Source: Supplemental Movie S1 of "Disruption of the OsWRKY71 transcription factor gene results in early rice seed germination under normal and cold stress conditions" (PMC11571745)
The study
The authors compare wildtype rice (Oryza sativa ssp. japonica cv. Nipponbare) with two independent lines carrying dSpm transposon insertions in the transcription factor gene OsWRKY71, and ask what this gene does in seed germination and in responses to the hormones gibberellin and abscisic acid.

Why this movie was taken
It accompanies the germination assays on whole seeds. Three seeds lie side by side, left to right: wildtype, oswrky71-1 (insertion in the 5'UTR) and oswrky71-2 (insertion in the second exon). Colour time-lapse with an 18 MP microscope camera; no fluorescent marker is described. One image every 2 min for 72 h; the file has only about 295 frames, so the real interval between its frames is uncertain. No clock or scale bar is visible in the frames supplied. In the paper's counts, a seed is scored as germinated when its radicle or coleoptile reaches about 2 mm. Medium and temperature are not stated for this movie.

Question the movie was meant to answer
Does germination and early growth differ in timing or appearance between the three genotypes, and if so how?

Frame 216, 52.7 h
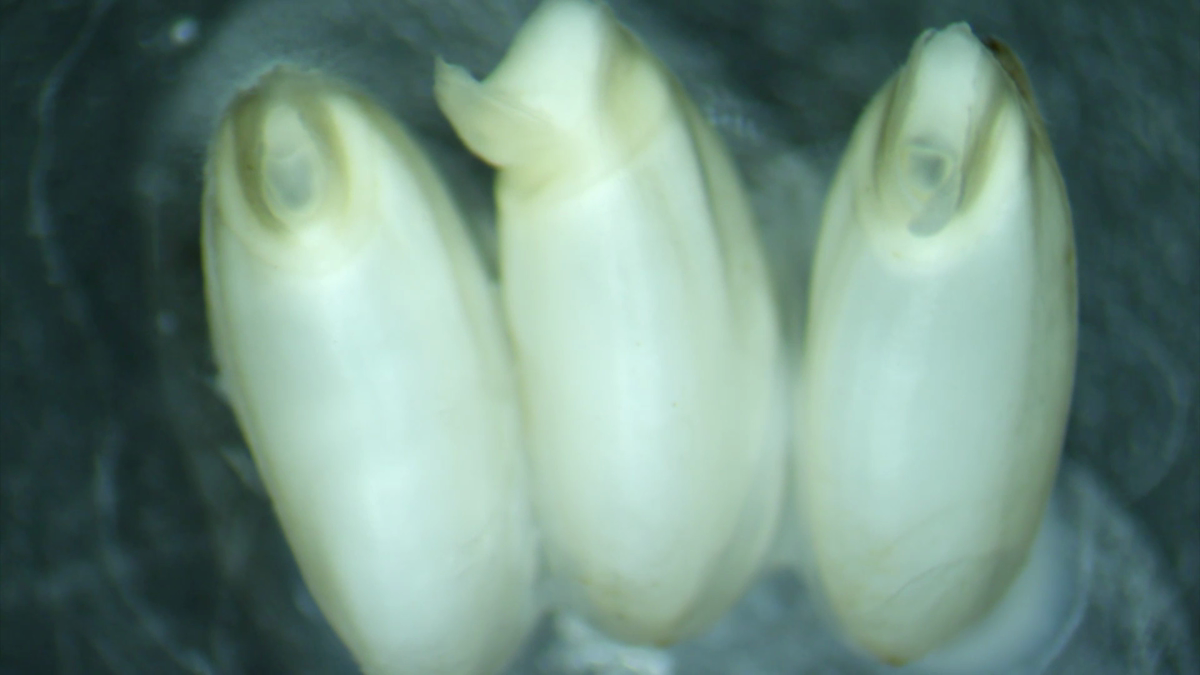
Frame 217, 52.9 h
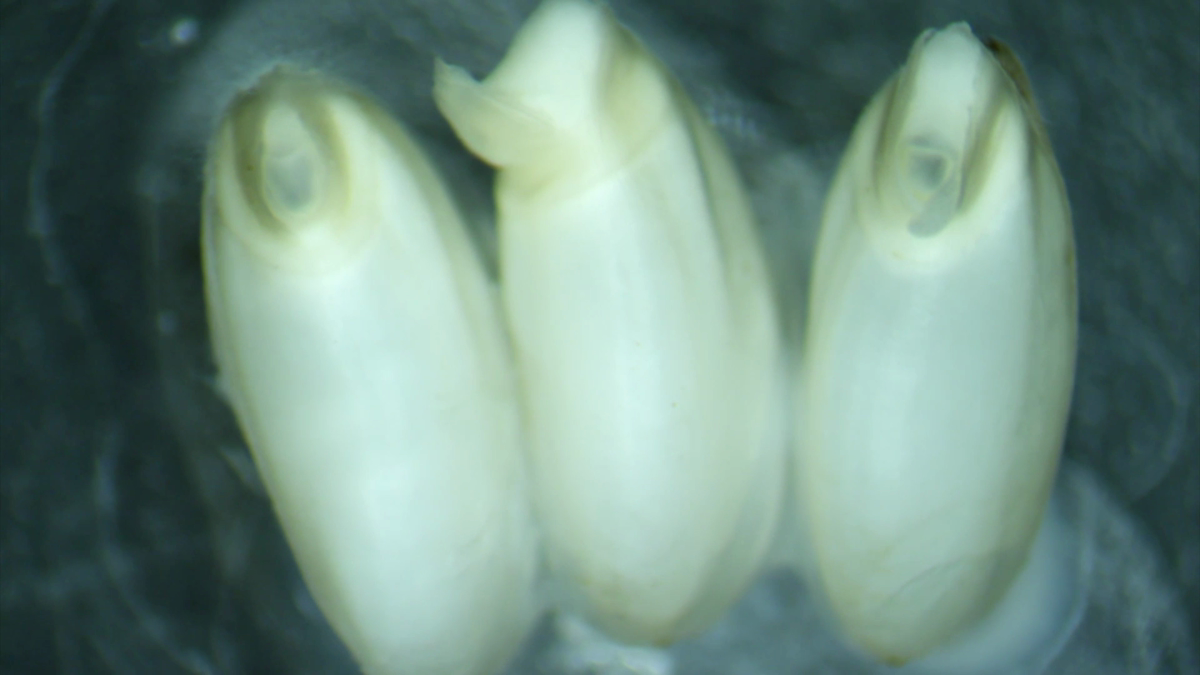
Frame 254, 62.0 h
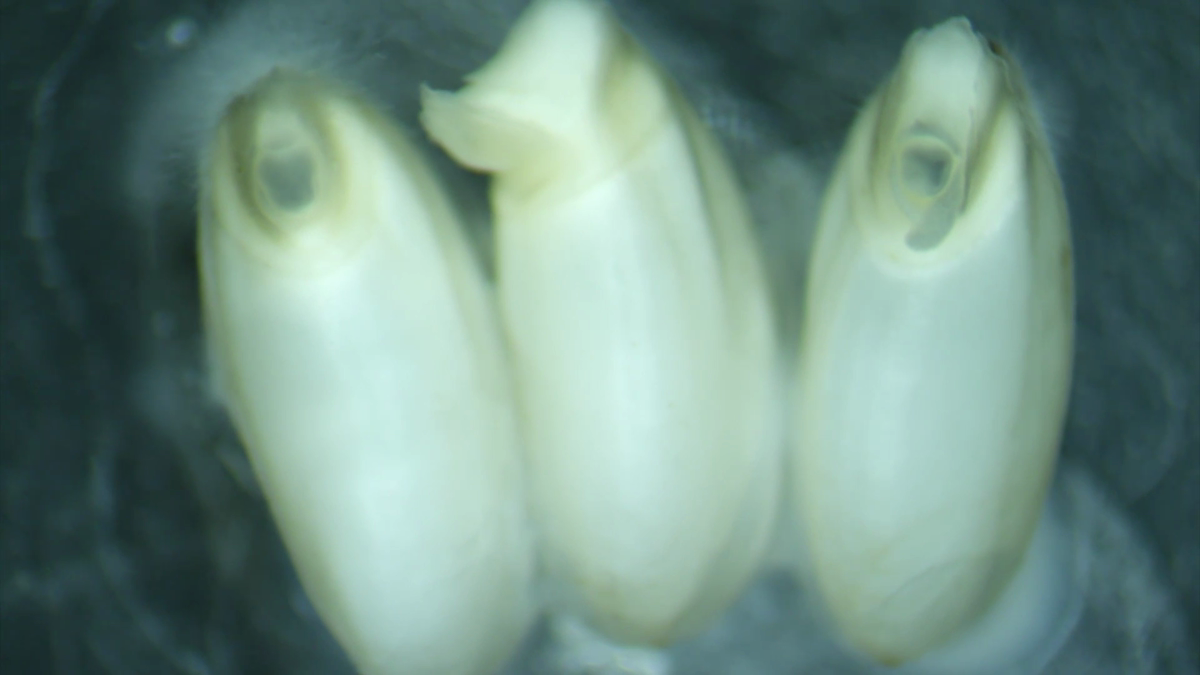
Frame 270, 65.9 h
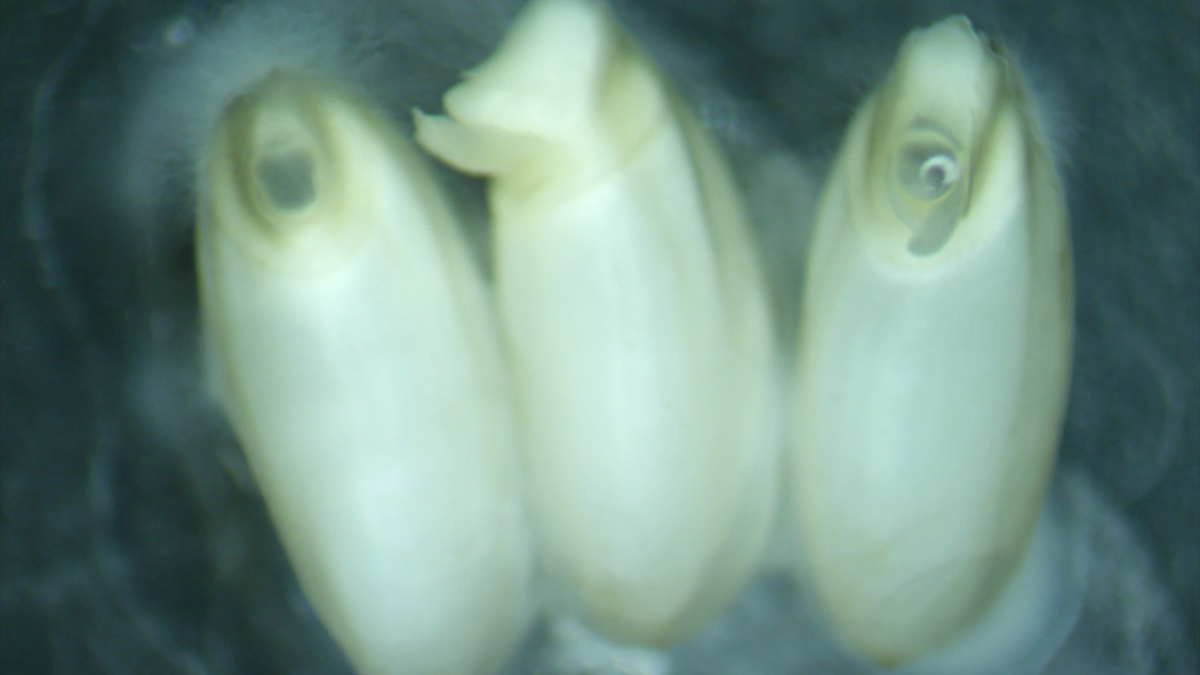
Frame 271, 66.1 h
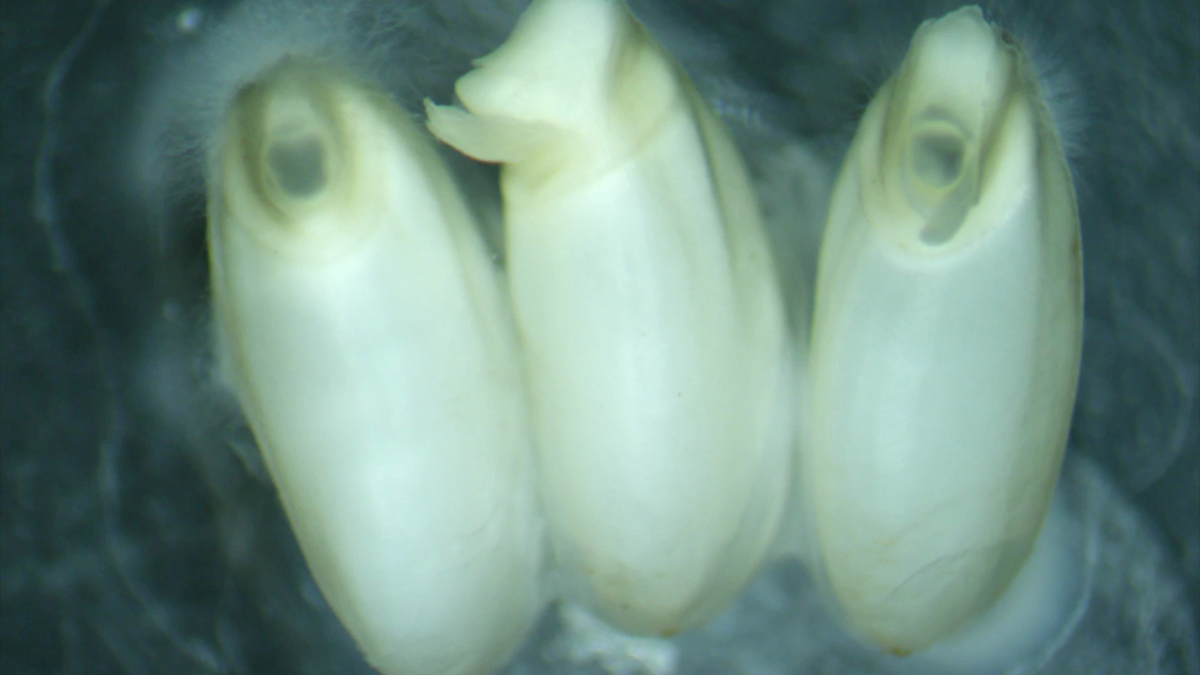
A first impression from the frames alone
A patch of the ruptured embryo becomes translucent without growing. Frames: in wildtype the rounded end toward the endosperm clears from about 47–50 h, gains an arched border with the paler tissue toward the grain tip, then darkens to 72 h while its width stays nearly constant and its outline turns from oval to squarer. oswrky71-2 forms a ringed disc and a dark, widening groove below it. Inference: three readings fit. The patch could be a coleoptile whose cells vacuolate while growing toward the viewer, a fluid-filled cavity opened by rupture, or tissue that is waterlogged or breaking down. Appearance in both genotypes argues against an OsWRKY71-specific effect. The choice matters because the first means successful germination and the last means failure.

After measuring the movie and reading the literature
Clearing disc in rice embryos does grow
In two of three germinating rice grains a patch of the newly exposed embryo turns see-through and darkens, and contrary to the first reading it widens over about a day; it is probably an ordinary young shoot seen end-on, although no shoot is seen to grow out of it and a fluid-filled hollow is not excluded.

When a rice embryo swells, its covering pericarp splits and the embryo axis shows through. Here the wildtype and oswrky71-2 grains are seen embryo-up, and oswrky71-1 almost side-on. The first reader described a patch that turns translucent without growing.

What is missing comes first. No shoot stands clear of the disc by the last frame in either face-on grain, the file holds no depth or viability information, and the one side-view growth test was negative.

The patch is real in 2 of 2 face-on grains. In wildtype it clears from about frame 194 after the split at frames 172-175; oswrky71-2 forms a ringed disc above a grey groove. Relative to endosperm it falls from 0.76 to 0.39 and 0.49 while the reference stays steady.

'Without growing' is wrong in both. Between frames 210 and 295 the wildtype patch widens from 36 to 56 px and lengthens from 45 to 60 px, the lengthening levelling off after about frame 268; the oswrky71-2 disc lengthens from 28 to 64 px. Grain width changes by 1-2%. Rims and groove edge move out too, which suggests tissue expansion rather than only a clearing front (inference).

In the side-on grain, a translucent crescent lies beyond the opaque edge on the endosperm side of the coleorhiza dome. Its outline is mildly convex, about 5 px over 45 px, but its thickness does not change over frames 272-295, about 5.6 h. If it is the same organ, which is inferred only from position, the disc is a dome rather than a hole; its growth is not shown.

A young coleoptile seen end-on remains the best reading, about 60%. Rice coleoptiles are hollow before leaves fill them, which could give a ring with a dark centre. A fluid-filled cup is about 27%: a bright ring enlarges inside the oswrky71-2 disc at 268-270 and vanishes at 271, when the plate moved, but a film drying over a dome would look alike. Breakdown is about 10%, and may be normal: the source paper's Fig. 7B model runs through programmed cell death and epiblast weakening. Fringes around two grains may be coleorhiza hairs or fungus.

The source paper does not describe the patch in the text, figures 3, 4, 5, 7 and 8, or supplements examined. The patch occurs in one grain with and one without the insertion; with one grain per genotype nothing further about OsWRKY71 follows. Most likely this is ordinary germination seen from an unusual angle; only the timing of the clearing is not found in print.

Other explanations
(a) Fluid-filled cup or cavity opened by rupture, about 0.27. For: sharp ring with directional internal shading in oswrky71-2; a bright ring with a dark centre (bubble, or ring-light reflection from a curved liquid surface) enlarges inside the disc at frames 268-270 and is gone at 271 after the plate moved; crescent thickness static. Against: a drying film over a dome would do the same; the disc keeps darkening after the ring vanishes; side outline is convex, though in a different grain. A coleoptile with a fluid-filled lumen would merge this with the best explanation.
(b) Tissue breaking down, about 0.10. Includes ordinary epiblast weakening: the paper's Fig. 7B model places programmed cell death before epiblast weakening and germination, so local breakdown need not mean failure. Waterlogging or decay: white fringes surround wildtype and oswrky71-2 (haze 52 to 100 and 59 to 102, far background 58 to 66), in places along the grain flank, so fungus is not excluded; coleorhiza hairs are the alternative (PMC8567703). Against decay: bordered expansion, no collapse, same sequence in 2 of 2 face-on grains.
(c) Exposure, focus or drying artefact, about 0.03. Against: stable endosperm reference and continuity across 271.

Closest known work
Nearest: PMC9372499 (passages read): real-time imaging and sections of submerged rice; the coleoptile is hollow and is later filled by leaves. Same: a hollow shoot sheath. Differs: submerged, sections 5 mm from the embryo, no clearing disc before emergence in the passages read. Left as new: only the time course of clearing in two grains.
PMC8567703 (passages read): Nipponbare embryos in air grow hairs over coleorhiza, epiblast and ventral scale; a possible source of the fringe; no patch described in passages read.
PMC4174136 (passages read): qLTG3-1 expression is associated with vacuolation of cells covering the embryo (citing Fujino 2008, not opened); a possible cause of clearing, no live view.
PMC4981591 (passages read): coleorhiza protrudes first, then radicle and coleoptile; it does not discuss translucency in passages read.
PMC7465159 (passages read): review; hollow coleoptile grows under water mainly by expansion of preformed cells.

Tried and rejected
Side-view growth test on the oswrky71-1 crescent: negative, thickness unchanged over frames 272-295; lower rows were only progressively uncovered by the flap and say nothing about growth. Convexity test: mildly positive. Parallax across 270/271: no height information; wildtype-body registration failed. Minimum-intensity series in a box picked up pericarp shadow. Radial outlines leaked in several frames, so registered line profiles were preferred, with oswrky71-2 horizontal values after 272 discarded. Bright ring at 268-270 as proof of a cavity: undiscriminating. No genotype timing or effect is claimed: one grain each, different orientations.

